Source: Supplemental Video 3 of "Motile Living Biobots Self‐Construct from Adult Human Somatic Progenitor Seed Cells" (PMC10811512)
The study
The authors grow multicellular spheroids, which they call Anthrobots, from single normal human bronchial epithelial (NHBE) cells of adult donors, not genetically altered. Cells grow in Matrigel for 14 days; the spheroids are then freed from the matrix and kept in low-adhesive dishes in liquid differentiation medium with retinoic acid. The authors examine their shape and behaviour.

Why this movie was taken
It is part of the basic description of the spheroids' behaviour in a bare dish, in the higher-zoom, narrower-arena view; another video shows a broader arena. Single panel: several spheroids in one round arena, in greyscale transmitted light (probably phase contrast), with no fluorescent marker. The supplement states 2.5 s between frames for 75 min, shown at 40 frames per second; the file has fewer distinct frames than that implies, so the real step between distinct frames is probably longer (unsure). No clock is printed. The age of the spheroids is not stated. Scale bar 100 µm.

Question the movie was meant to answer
What do individual spheroids do over time when left undisturbed in the arena, and how do they compare with one another?

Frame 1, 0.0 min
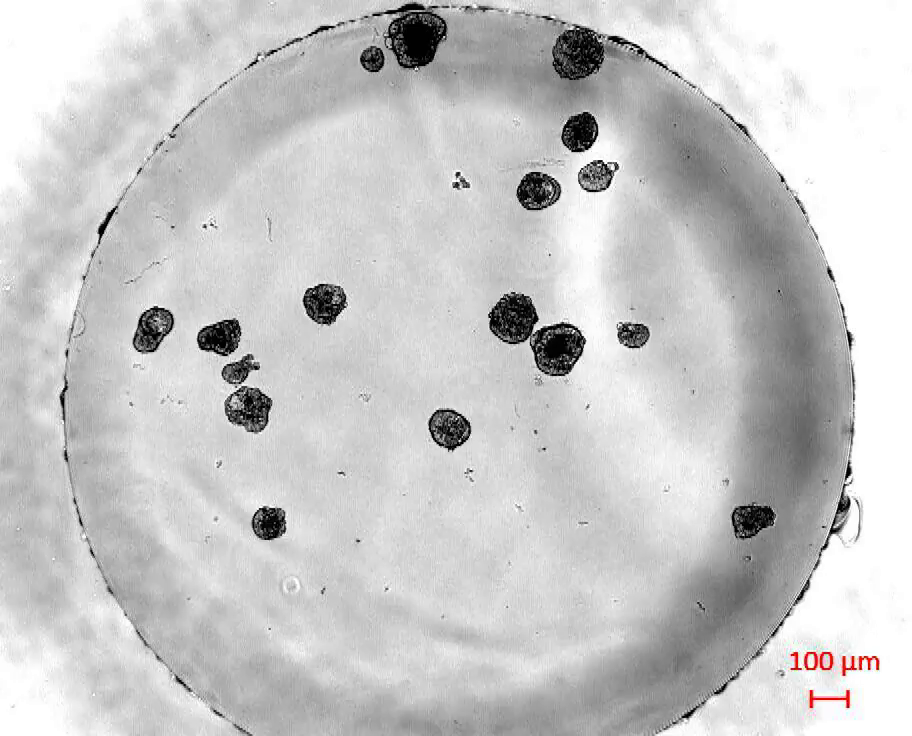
Each spheroid is a small airway epithelium grown from one adult bronchial cell, with no genetic alteration. In other work, airway basal cells grown in Matrigel divide into a hollow ball with the apical face turned inward. Freed from the matrix and given retinoic acid, such balls can turn that face outward and differentiate multiciliated cells. In the airway, these cells' motile cilia move mucus over a fixed tissue; on a free body the same beating should push the whole tissue through the medium. At this size viscosity dominates, so a spheroid would stop almost as soon as its cilia stopped, and its path should depend on how many cilia it carries and where they lie. The undisturbed arena tests whether individuals move, and whether differences in body and ciliation give different behaviours.

About seventeen spheroids now lie scattered, a few in near contact or close to the wall. They are already unlike one another: roughly 70 to 150 µm across, some round and smooth, others lobed, elongated or carrying attached cell clumps. Several have dark cores, perhaps dense tissue or debris-filled lumens, since thickness alone also darkens transmitted light. Cilia are not resolved, and one frame cannot show which spheroids are motile.

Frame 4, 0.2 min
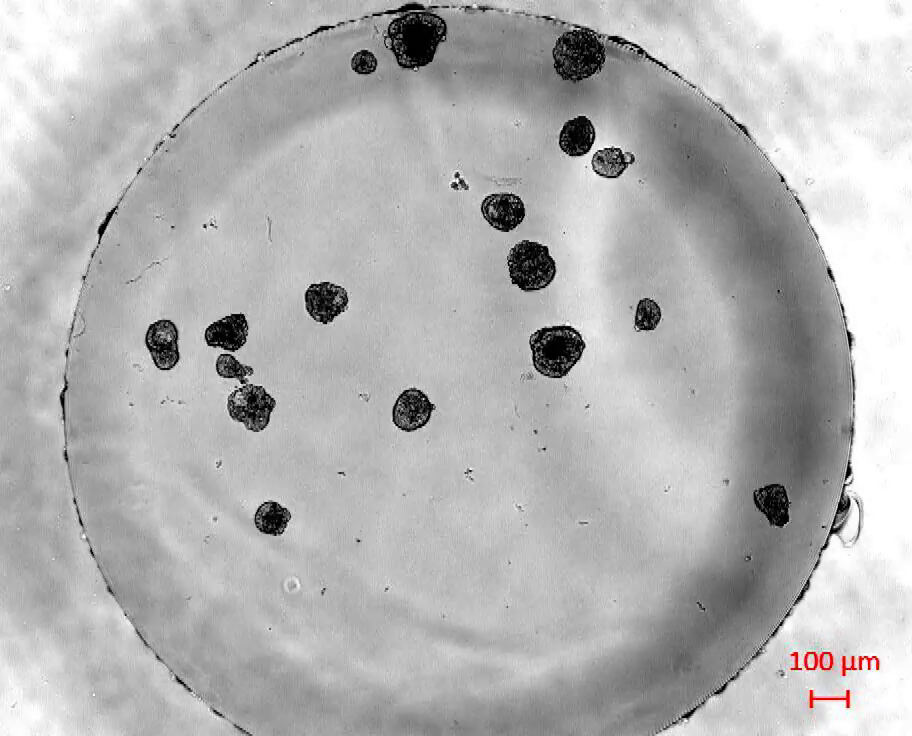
Some spheroids are now propelling themselves while others stay put, so the arena holds a mixed population. The large spheroid that nearly touched a dark-cored neighbour has moved about 140 µm, roughly one body length, while that neighbour has barely shifted. The spheroid with a tiny bead on its rim and the one with the pale rim have each travelled a little over 100 µm, and the one with a larger nub about 50 µm; two large spheroids by the wall and several others hardly changed position. Neighbours head in different directions and debris on the floor stays in place, which argues against bulk flow or stage drift and for thrust from each body, probably its own cilia.

Many movers also turn: the bead has gone about a quarter turn round its spheroid, and the elongated ones have reoriented. Uneven ciliary coverage would produce such torque, though that is a guess. The labels imply at least 13 µm/s for the fastest. Still spheroids may lack enough outward cilia, be stuck, or have opposing forces that cancel.

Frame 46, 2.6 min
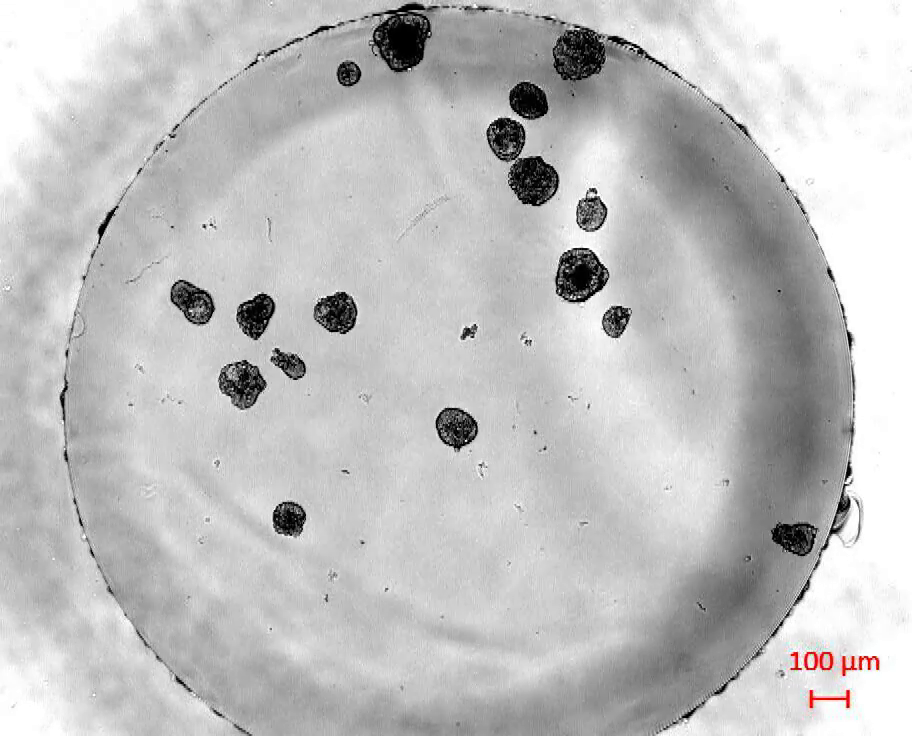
Several spheroids are tracing loops, so their thrust and torque seem fixed to the body. The nubbed spheroid shows this best: it has swum about three-quarters of a circle roughly 370 µm across, at a steady 5-6 µm/s by the labels, with its nub pointing forward throughout. Stable, lopsided ciliary coverage would produce this, with each body's asymmetry setting the curvature. The large round spheroid keeps returning to the same patch because it circles faster, about once every 1.1 min on a loop some 300 µm across, near 14 µm/s. The elongated one turns within about a body length, while one large spheroid at the wall stays put.

The round spheroid also met a debris clump, dragged it nearly 400 µm and left it behind, where it has stayed; brief sticking or ciliary flow could explain the pickup. Later it touched the dark-cored neighbour and moved away, so contact did not bind them. That neighbour is a slow mover rather than inert: its drift of about 200 µm began before they touched, though nearby flow may have helped.

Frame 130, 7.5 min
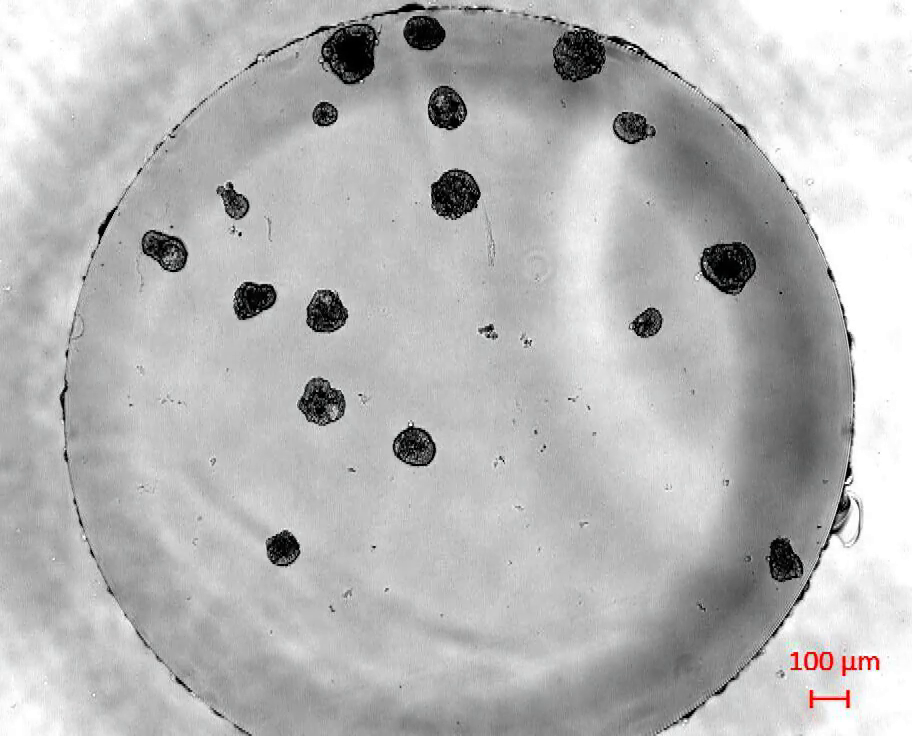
The nubbed spheroid has closed its loop, with the nub still facing forward, confirming that its thrust and torque are stable. It passes almost the same place with the same heading a little under 4 min apart, on a circle about 370 µm across, at roughly 5 µm/s by the labels. The small spheroid with a cell clump instead arcs past its neighbours with the clump facing different ways relative to travel, so it probably spins as it goes.

The dark-cored spheroid has arced nearly 400 µm away from the large round one, strengthening the case that it swims on its own. One dark spheroid reached the wall and now slides along it; the large one ahead creeps the same way, while another at the wall remains still.

The dropped debris has crept about 50 µm since, while debris beside it has not moved, so weak local flow or contact is likelier than bulk drift.

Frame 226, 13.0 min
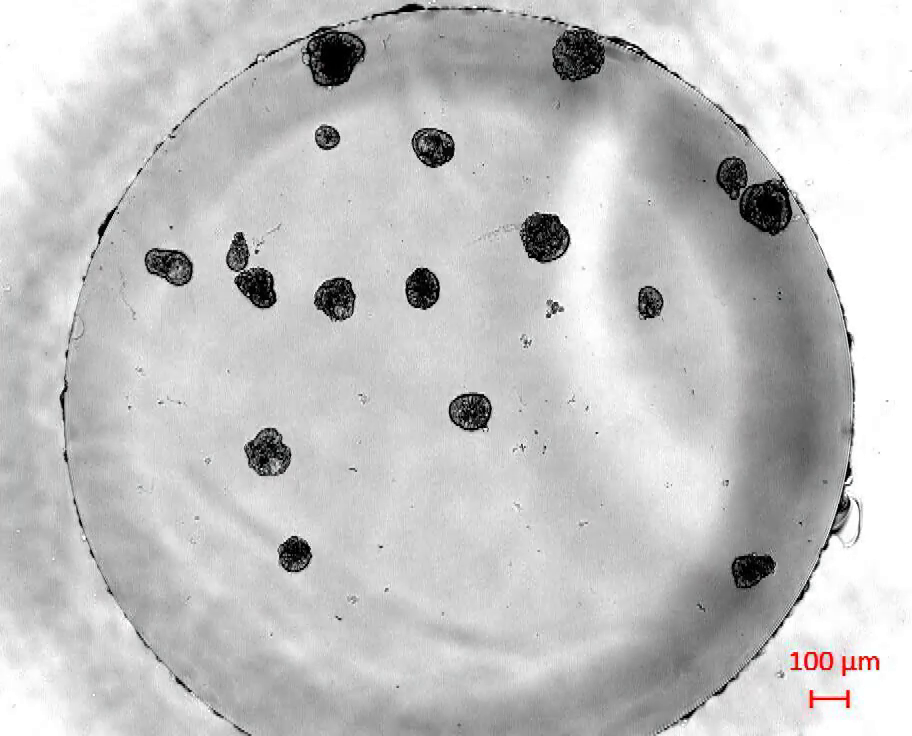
Contact is now changing how individual spheroids travel. The nubbed spheroid completed another loop, then met the dark-cored spheroid, which had itself swum about 180 µm to the wall. By 11.5 min they touched nub-first, and both have stopped. Opposing thrust, wall confinement or brief adhesion could explain the stall.

The wall does not trap every swimmer: the dark spheroid sliding along it turned off beside a large one and ended about 650 µm inward, while the other large wall spheroid stayed put. Not all of that was its own swimming. Around 12.3 min the large circler ran against it and moved it some 180 µm in about 20 s, in the circler's own direction, before they parted.

The small clump-bearing spheroid tumbled almost in place, then moved about 120 µm to abut a neighbour. Its clump faces a new way at each time point, which supports spinning driven by strong torque.

The circler still loops, but its patch is shifting. A thread beside it has swung roughly a quarter turn, and its dropped debris jumped about 110 µm as it returned, while adjacent debris stayed. Local ciliary flow or direct tugging is likely.

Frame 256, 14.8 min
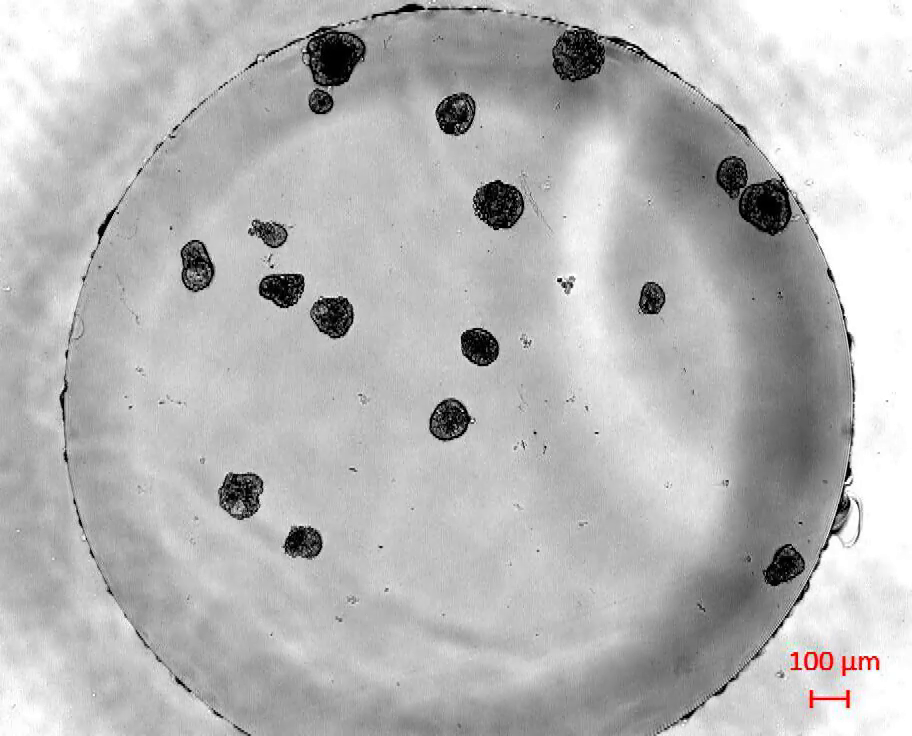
Several spheroids are circling fast, which supports the idea of thrust and torque fixed to each body. The large round one comes back near its start about every 0.8 min, on a loop roughly 250 µm across, which by the labels is about 16 µm/s. Its loop drifts a little each cycle, so successive turns are not identical. The spheroid carrying a tiny bead circles more tightly, about 130 µm across, and the bead tends to face the same way when the body returns to the same place, as expected if turning and travel are coupled.

Turning is not always fixed, however. The small round spheroid far from the others had been making one loop, only about 40 µm across, every 2 min; since about 13 min it has sped up progressively, to about 0.7 min per loop. Release from floor drag or stronger ciliary beating could do this.

Contact outcomes differ. The nubbed spheroid remains stalled against the dark-cored one, now for over 3 min, whereas the clump-bearing one left its neighbour and kept tumbling. Strong torque may break weak contacts, though adhesion was not measured. A dark spheroid crossed about 220 µm despite close passes by the large circler, moving on even when that was distant, so it probably swims itself.

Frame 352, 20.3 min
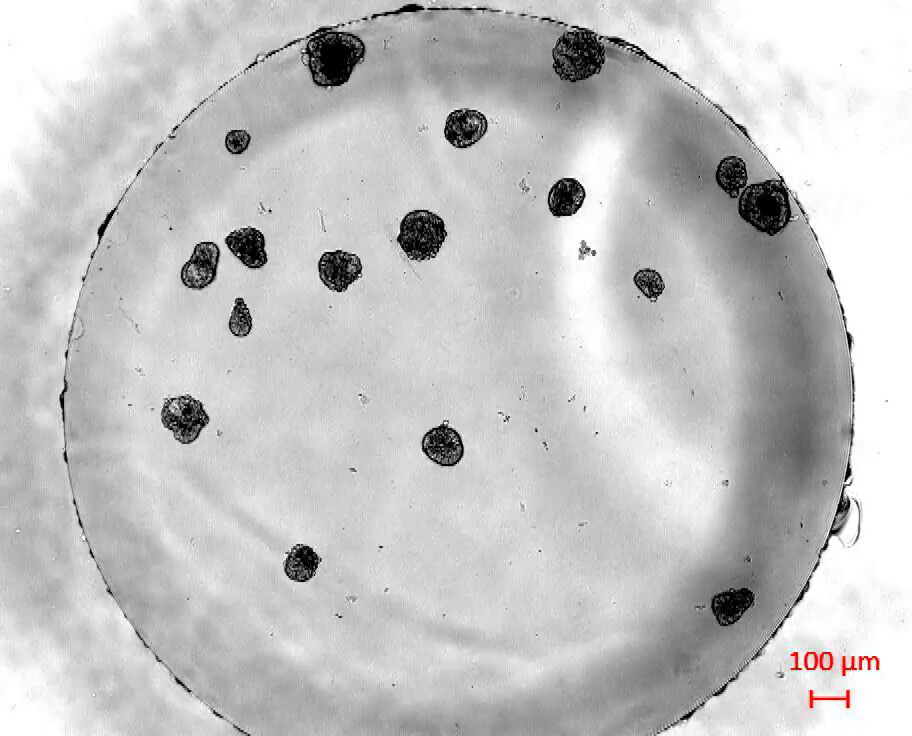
Differences between individuals are mostly persisting, as expected if propulsion is built into each body. The dark spheroid arcs about 480 µm away from the bead-bearing one. It nearly halts around 16 min, then moves on at about 1.5 µm/s by the labels. Brief spurts of 3-5 µm/s come as the large circler passes within about a body diameter, and they point along the circler's own sweep, so these look like pushes or entrainment added to slower self-propulsion; a changing heading or drag might explain the halt. It gathers debris on the way, shifts a larger clump by about 60 µm on contact, then moves on, so its hold is transient. Weak sticking or ciliary flow would both fit.

The four-lobed spheroid leaves its small round neighbour on a smooth arc at only about 1 µm/s, while that neighbour keeps to tiny, quick loops of about 0.5 min. The clump-bearing one keeps tumbling, touching neighbours and slipping between them. The nubbed spheroid remains stalled after over 8 min of contact. Lasting adhesion now looks more plausible, though thrust against the wall-backed neighbour could also hold it. Two large wall spheroids still do not move.

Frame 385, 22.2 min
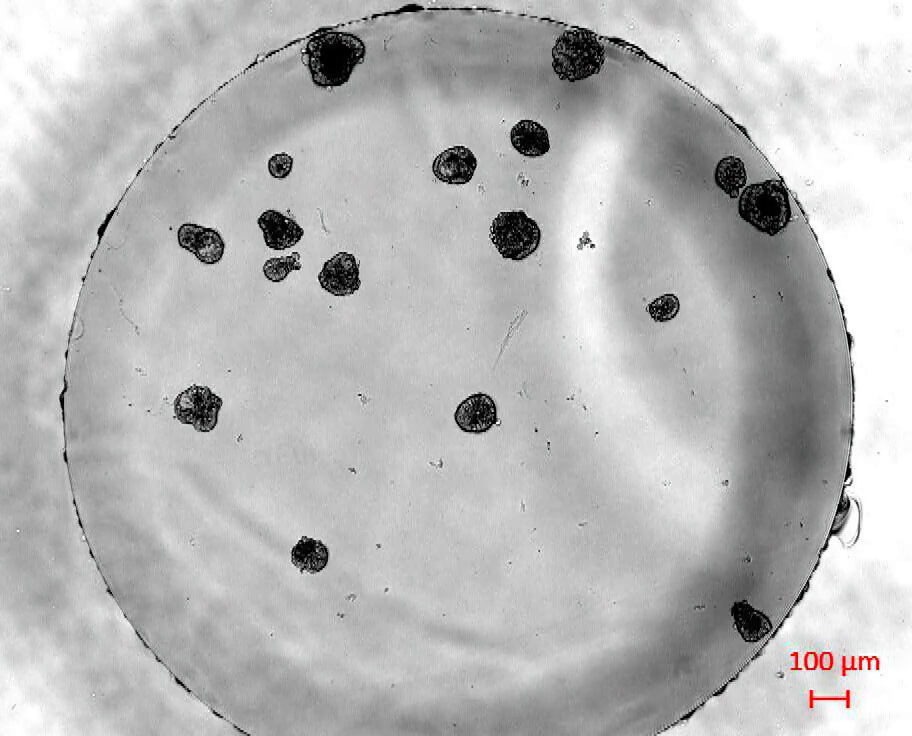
Several spheroids are repeating their own loops at very different rates, as expected if each body sets its own thrust and torque. The bead-bearing spheroid gives the clearest check: each time it returns to an earlier position its bead faces the earlier way, so turning and travel are coupled. One lobed mid-arena spheroid nearly closes a loop of roughly 70 µm, less than its own diameter, at a rate of about one per 2.3 min, while the large circler goes round its much wider loop about every 0.7 min, a little faster than before.

Not every swimmer persists: the four-lobed spheroid, which had been arcing at about 1 µm/s, slows almost to a halt with nothing touching it. Sticking to the floor or loss of net ciliary thrust would look the same here.

The circler also moves its surroundings. A loose thread shifts twice and swings when the body reaches that side, while another thread farther away stays put, favouring local ciliary flow or tugging. The dark spheroid arcs about 180 µm, leaving its debris clump behind. The clump-bearing one tumbles into a gap between two neighbours. The nubbed spheroid has now been stalled for over 10 min.

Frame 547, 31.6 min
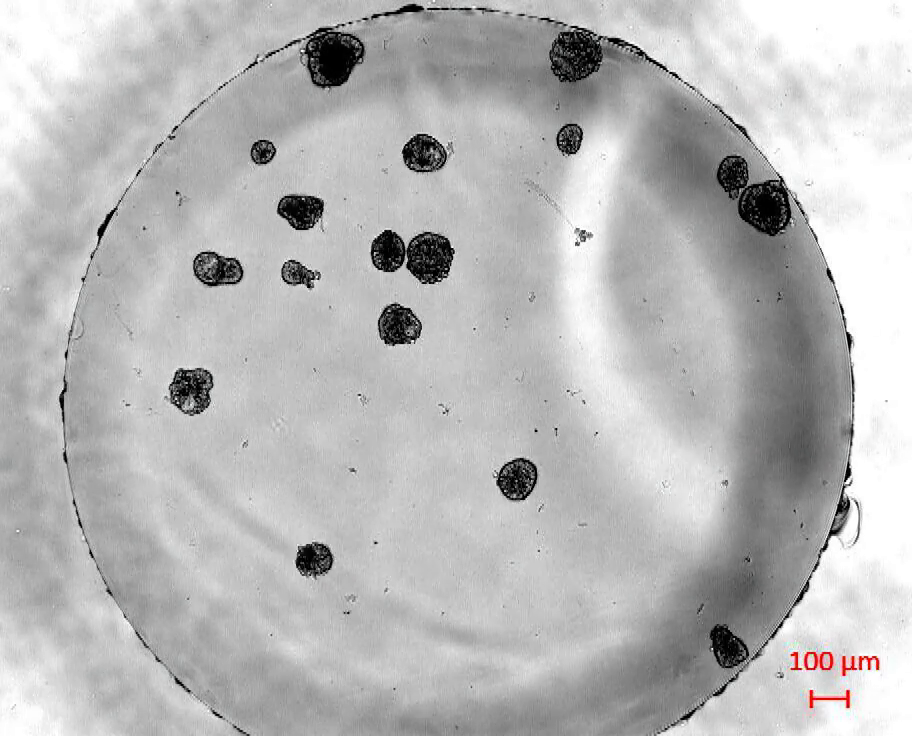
Some spheroids keep their style of travel while others change it. The dark spheroid swims about 600 µm away, slows beside a small round neighbour near the wall, then turns back and separates from it, averaging about 2 µm/s by the labels. It is now against the large circler. Its thrust persists, while neighbours, drag or a changing heading may alter its speed.

The small oval spheroid shows that a gait can change. It had circled tightly in one place, but then swims some 600 µm almost straight to the wall at about 6 µm/s, slides along to a motionless large spheroid, rests against it for about a minute, and leaves. It then loops in the opposite sense. A body that rolled upside down against the wall would reverse its apparent handedness without any change in its cilia, although this is a guess.

By contrast the nubbed one stays stalled, so contact or the wall alone need not trap a swimmer; adhesion or contact geometry probably matters. The four-lobed spheroid has stopped, shifting under 50 µm in over 9 min. The elongated one near the wall keeps looping there.

A long thread is carried progressively around the circler's orbit, as local ciliary flow or tugging would do.

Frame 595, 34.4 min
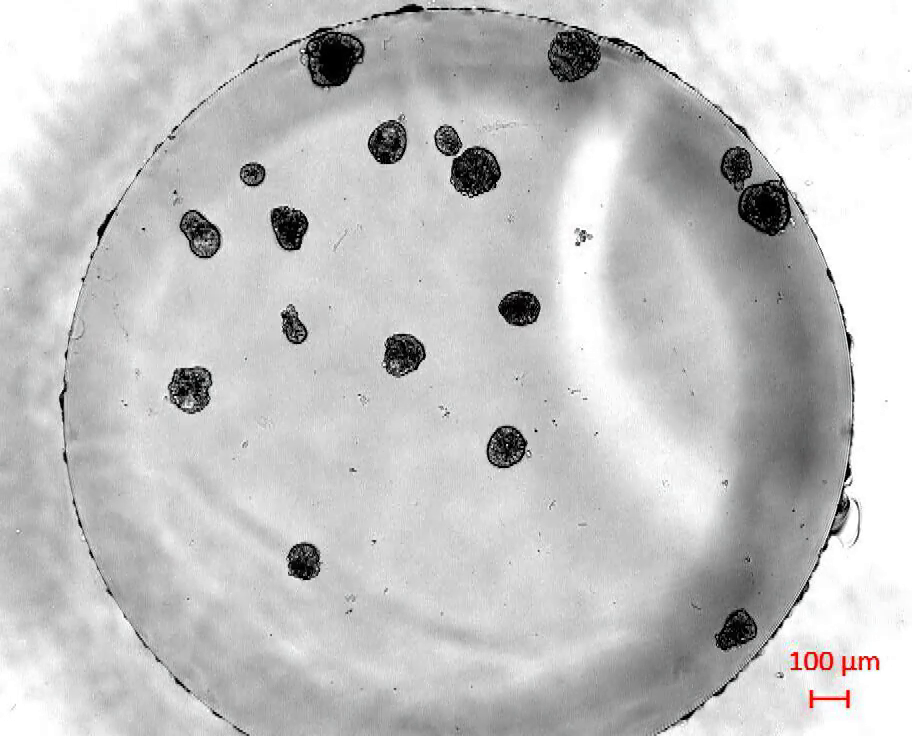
Swimmers part from the large circler under their own power, but while it touches them it can carry them. The dark spheroid is moved about 60 µm along the circler's sweep as they separate, then swims on a smooth arc, covering nearly 400 µm in all at about 2 µm/s by the labels. It holds its course even as the circler passes to one side and back, which favours its own thrust for most of that path.

The small oval spheroid is carried farther. It loops within about 150 µm for over 2 min until, around 34.0 min, the circler reaches it; the two then travel together, the oval riding against the circler for more than 300 µm in about 20 s, at some 15 µm/s, well above its own 6 µm/s. Pushing, brief sticking or ciliary flow between the bodies could hold it there.

The clump-bearing spheroid still spins steadily while drifting about 140 µm. The long thread has moved round to another side of the circler's orbit, so loose material is carried too. The nubbed spheroid shifts only about 20 µm, its nub still against its neighbour, suggesting a pivot rather than release.

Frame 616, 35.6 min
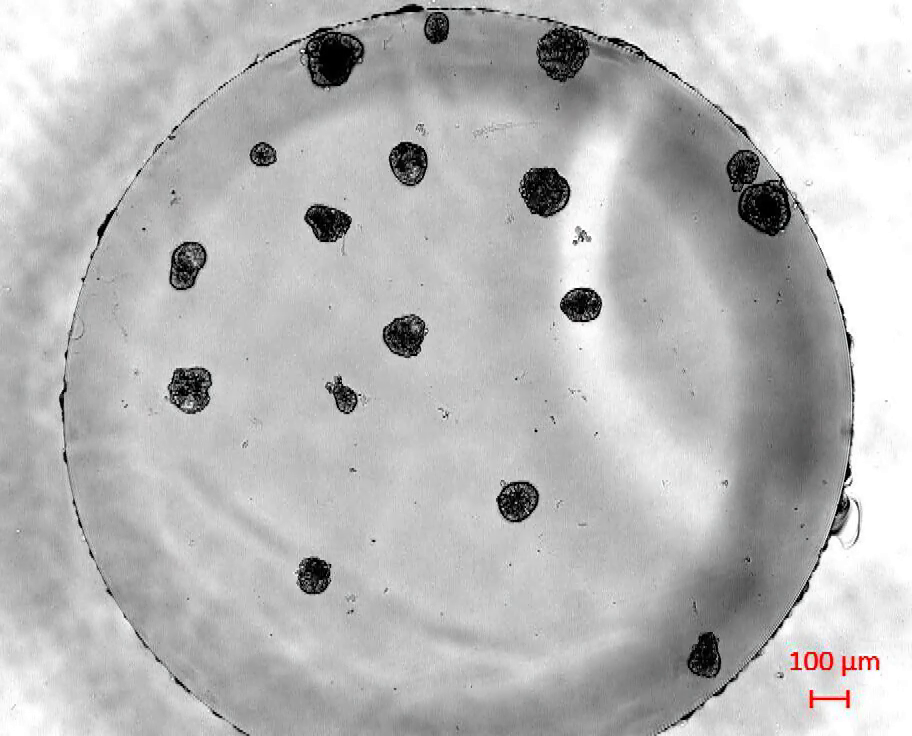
The fast circlers stir the medium around them, most likely with the same cilia that propel them. The mid-sized spheroid looping between the large circler and the tiny round one carries debris around itself, from its side, underneath, to the far side and then above it. A visible gap separates them at some moments, which favours flow over attachment. A thread beside the slowly turning angular spheroid stays put, so stirring is local and probably differs between bodies.

The large circler returns to nearly the same places every 0.7 min or so, which implies about 18 µm/s by the labels. It twice comes almost against the dark spheroid, which still advances about 160 µm.

The small oval spheroid leaves the circler, swims about 300 µm to the wall at roughly 6 µm/s, then stalls there. The nubbed one stays docked. One large, long-still wall spheroid shifts about 30 µm, mainly at the end, with nothing touching it; whether it is starting to swim is unclear.

